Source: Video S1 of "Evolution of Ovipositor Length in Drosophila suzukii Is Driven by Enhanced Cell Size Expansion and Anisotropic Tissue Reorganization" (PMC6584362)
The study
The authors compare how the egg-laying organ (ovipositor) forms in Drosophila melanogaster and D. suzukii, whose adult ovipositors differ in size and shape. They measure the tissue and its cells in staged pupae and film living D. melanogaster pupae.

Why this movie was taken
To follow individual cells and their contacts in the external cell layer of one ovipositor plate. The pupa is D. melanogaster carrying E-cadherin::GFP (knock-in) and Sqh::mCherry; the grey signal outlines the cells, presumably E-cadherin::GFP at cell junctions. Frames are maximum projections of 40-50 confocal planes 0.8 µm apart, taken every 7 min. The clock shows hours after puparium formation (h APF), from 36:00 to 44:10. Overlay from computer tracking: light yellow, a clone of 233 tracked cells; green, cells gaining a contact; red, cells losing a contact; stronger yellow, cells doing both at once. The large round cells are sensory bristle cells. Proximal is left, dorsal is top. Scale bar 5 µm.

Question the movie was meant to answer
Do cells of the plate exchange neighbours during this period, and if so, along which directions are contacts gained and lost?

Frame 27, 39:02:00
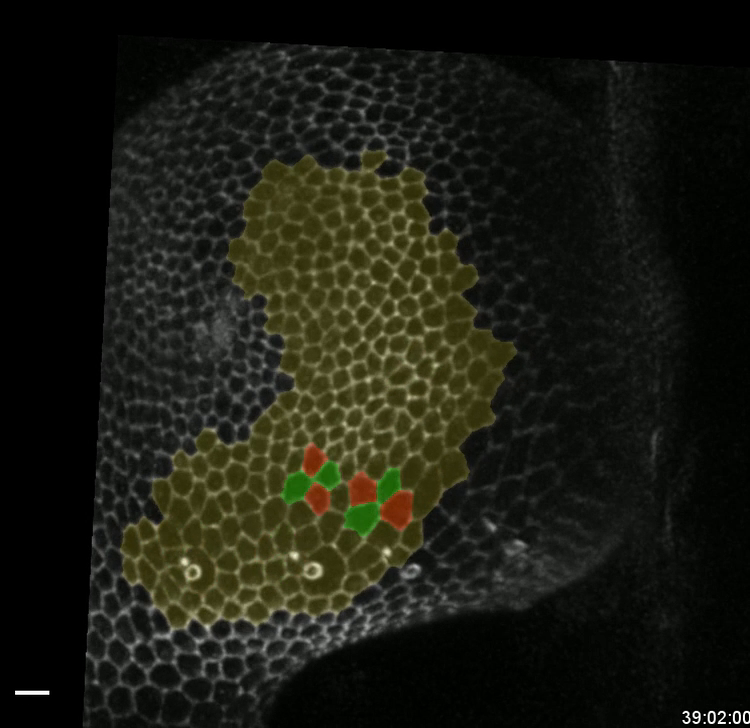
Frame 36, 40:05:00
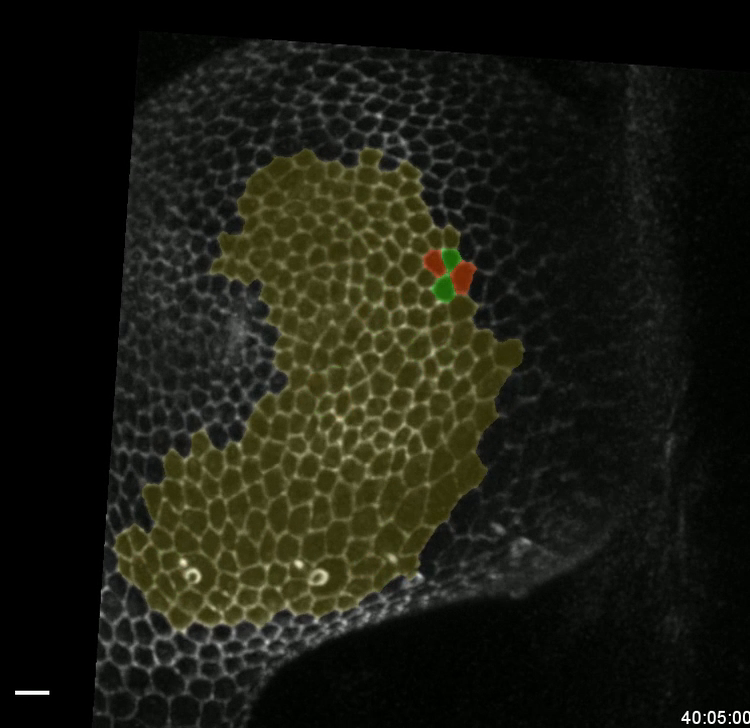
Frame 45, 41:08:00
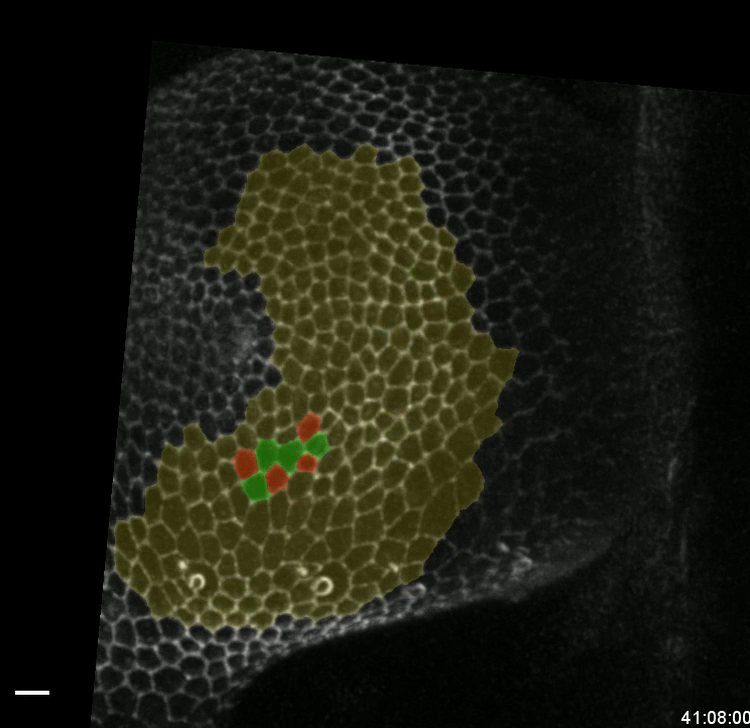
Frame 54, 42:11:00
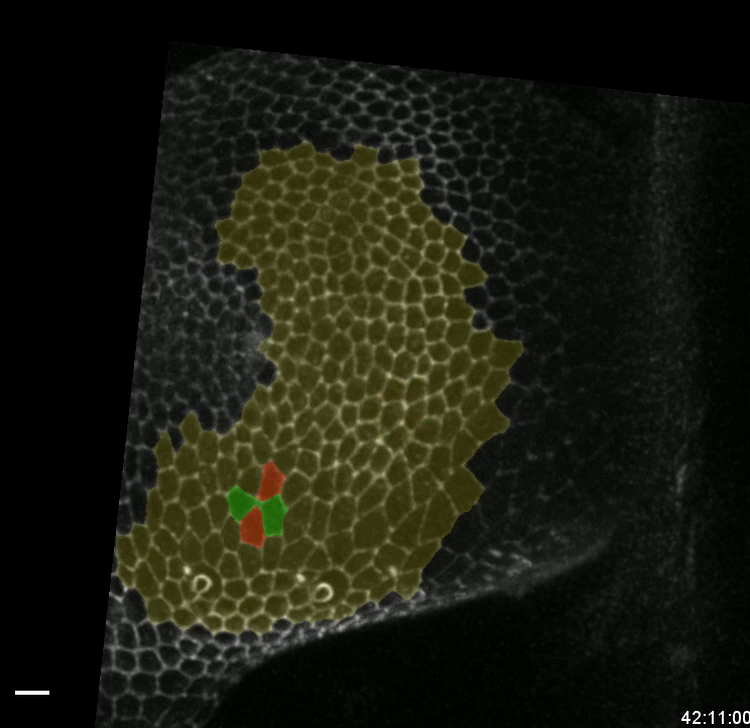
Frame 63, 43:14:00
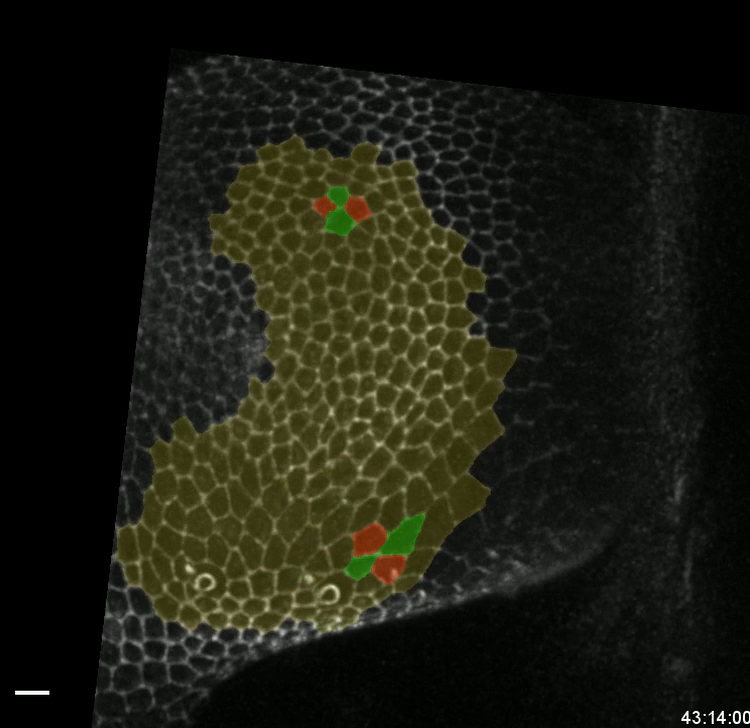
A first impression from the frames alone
New contacts form along the cells' long axis, the wrong sign for simple stretch relaxation. Seen: from about 38 h the ventral cells become long in the dorsoventral to dorsodistal-ventroproximal direction, and many nearby quartets gain contacts along that same direction (38:48, 39:16, 40:26, 42:32, 42:46, 43:14, 43:28). Established: if a sheet is stretched and exchanges neighbours to relax, contacts are lost along the long axis and gained across it. Gaining contacts along the long axis tends to raise cell elongation rather than relieve it. Active intercalation in other epithelia can give this sign. Inference: in this region exchange may be partly driven by the cells, with dorsoventral cell stretching as its mechanical counterpart. That would explain why biased exchange does not elongate the patch. The notes treat the two as offsetting but do not use their relative sign to separate active from passive exchange. Reversed events (40:54, 41:50, 42:11, 43:00) fit passive relaxation, so both modes may coexist.

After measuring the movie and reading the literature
Cells swap neighbours obliquely, not to relieve stretch
In the lower part of one developing fly egg-laying plate, 47 of 57 neighbour swaps followed the direction in which the sheet was already shearing, and 36 of 57 were oriented against relaxing the local stretch of the cells.

The first reader saw ventral cells stretching dorsoventrally while swaps brought cells together along that axis, and suggested cell-driven exchange. The sign rule is right: a stretched sheet relaxing by exchange gains contacts across the stretch. What cannot be tested here is the cause: there is no z-stack, no myosin channel and no cut.

I segmented and tracked the clone and confirmed from the junctions that green pairs gain contact and red pairs lose it. Ventral cells above the bristles do stretch, to a half-log aspect ratio near 0.15, close to dorsoventral.

Against local elongation, gained pairs align (+0.39), but lost pairs do not lie across it (-0.10, interval including zero). That meets one of the reader's refuting conditions. After removing the bias that stretch gives to every centroid line, the contrast is 0.24 (p=0.007), with the anti-relaxation sign in 36 of 57 events. It weakens in the most stretched places and vanishes outside the ventral zone. Relaxation of stretched cells is thus not the ventral majority, but 21 of 57 events have its sign.

The stronger pattern is oblique. In 47 of 57 ventral events the exchange extends tissue on the dorsoproximal-ventrodistal side; the pure proximodistal part is at chance, 29 of 57. Tracked cells show the tissue shearing on this axis by 0.21-0.26, with cell shape contributing slightly the other way and exchange supplying the rest. To limit circularity I measured shear only before each event, without the swapping cells: it predicts direction in 47 of 57 (0.49, shuffled 0.20), and the surrounding ring in 44 of 57. Outside the ventral zone it does not (26 of 45). The reader's idea that exchange and stretching cancel is wrong here.

Video S2 shows the same oblique residual, -0.126±0.027i, but only near the bristle edge: 60-170 px away it is -0.023±0.021i. I did not score single exchanges there.

Distally, cells lean opposite to passive flow at 25 of 28 events, and S2's distal half agrees; proximally there is no such sign (17 of 29). The distal edge is steep and dim, so projection could contribute. Active drive is possible, not shown.

Figures 3N-O already plot the pooled axes with the tilt; Figure S2F-G averages over the plate, hiding the ventral stretch. Exchange opposing cell shape is known in the pupal wing and oblique exchange in male genitalia. This is a new regional case of a known kind, with a corrected description.

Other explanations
(1) Exchange driven within this region, against cell shape (about 30%, overlaps the best explanation). For: in 25 of 28 distal events the oblique part of local elongation has the sign opposite to passive flow; distal cell shape +0.151±0.023i against tissue -0.265±0.037i; Video S2 distal half, cell shape +0.119±0.016i and residual -0.170±0.030i, n=35. Against: proximally only 17 of 29; S2 proximal cell shape -0.011±0.021i. No myosin or cuts.
(2) Externally imposed shear with plastic exchange (about 40%). For: exchanges follow pre-existing shear; authors see the plate pulled toward the abdomen. Against: distal cells lean the wrong way.
(3) Projection or changing tilt as cause of the distal cell-shape sign (about 25%); as cause of T1 direction under 10%. For: flat maximum projection; the sign appears at the steep, dim distal edge in both movies. Against: T1 identity does not depend on tilt; distal projected area grew 0.52 (log), no less than proximal 0.44.
(4) Geometric bias of centroid lines: explains part of raw +0.39, not D=0.24.
(5) Passive relaxation of local cell stretch: not supported as the ventral majority, but 21 of 57 events have its sign, and dorsally it is not excluded.

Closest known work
Nearest opened: PMC4574473 (passages), pupal wing: early T1s shear along AP while cells elongate along PD, judged active because T1s oppose tissue shear. Same: exchange opposing cell shape, shear decomposition. Differs: here T1s follow tissue shear and lie oblique to the main cell elongation. Left as new: the ventral regional pattern in the ovipositor and the event-by-event test.
PMC4682055 (passages): male genitalia rotation; oblique, myosin-dependent exchange. Same: oblique axis in pupal terminalia. Differs: chiral ring tissue, myosin measured.
PMC10156166 (passages): model; active T1s extend tissue perpendicular to the pulling stress. Same sign logic, theory.
PMC10843330 (passages): wing; stress and elongation can differ through an active term, so elongation alone is not a stress gauge.
PMC4913901 (not opened, abstract): cells elongate and intercalate along the converging axis.
PMC6584362 (source, opened): pooled T1 axes.

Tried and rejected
Finer segmentation over-split late cells (238 to 264 cells) and was replaced. Automatic T1 scoring was not attempted in Video S2: too few cells stay tracked. Event-by-event elongation barely adds to the regional mean: -0.24 against shuffled -0.18±0.05; distal -0.30 against -0.33. Distal T1-shear agreement measured after events equals its shuffle (0.52 against 0.50±0.08). The first Video S2 band hid that the signal is only near the bristle edge. The claim that biased exchange fails to deform the patch is rejected ventrally. PD is taken as horizontal; naming of 'oblique' shifts if the bristle row is tilted, alignment scores do not. Video S2 from frame 106 on was left out: blank splice, second animal.

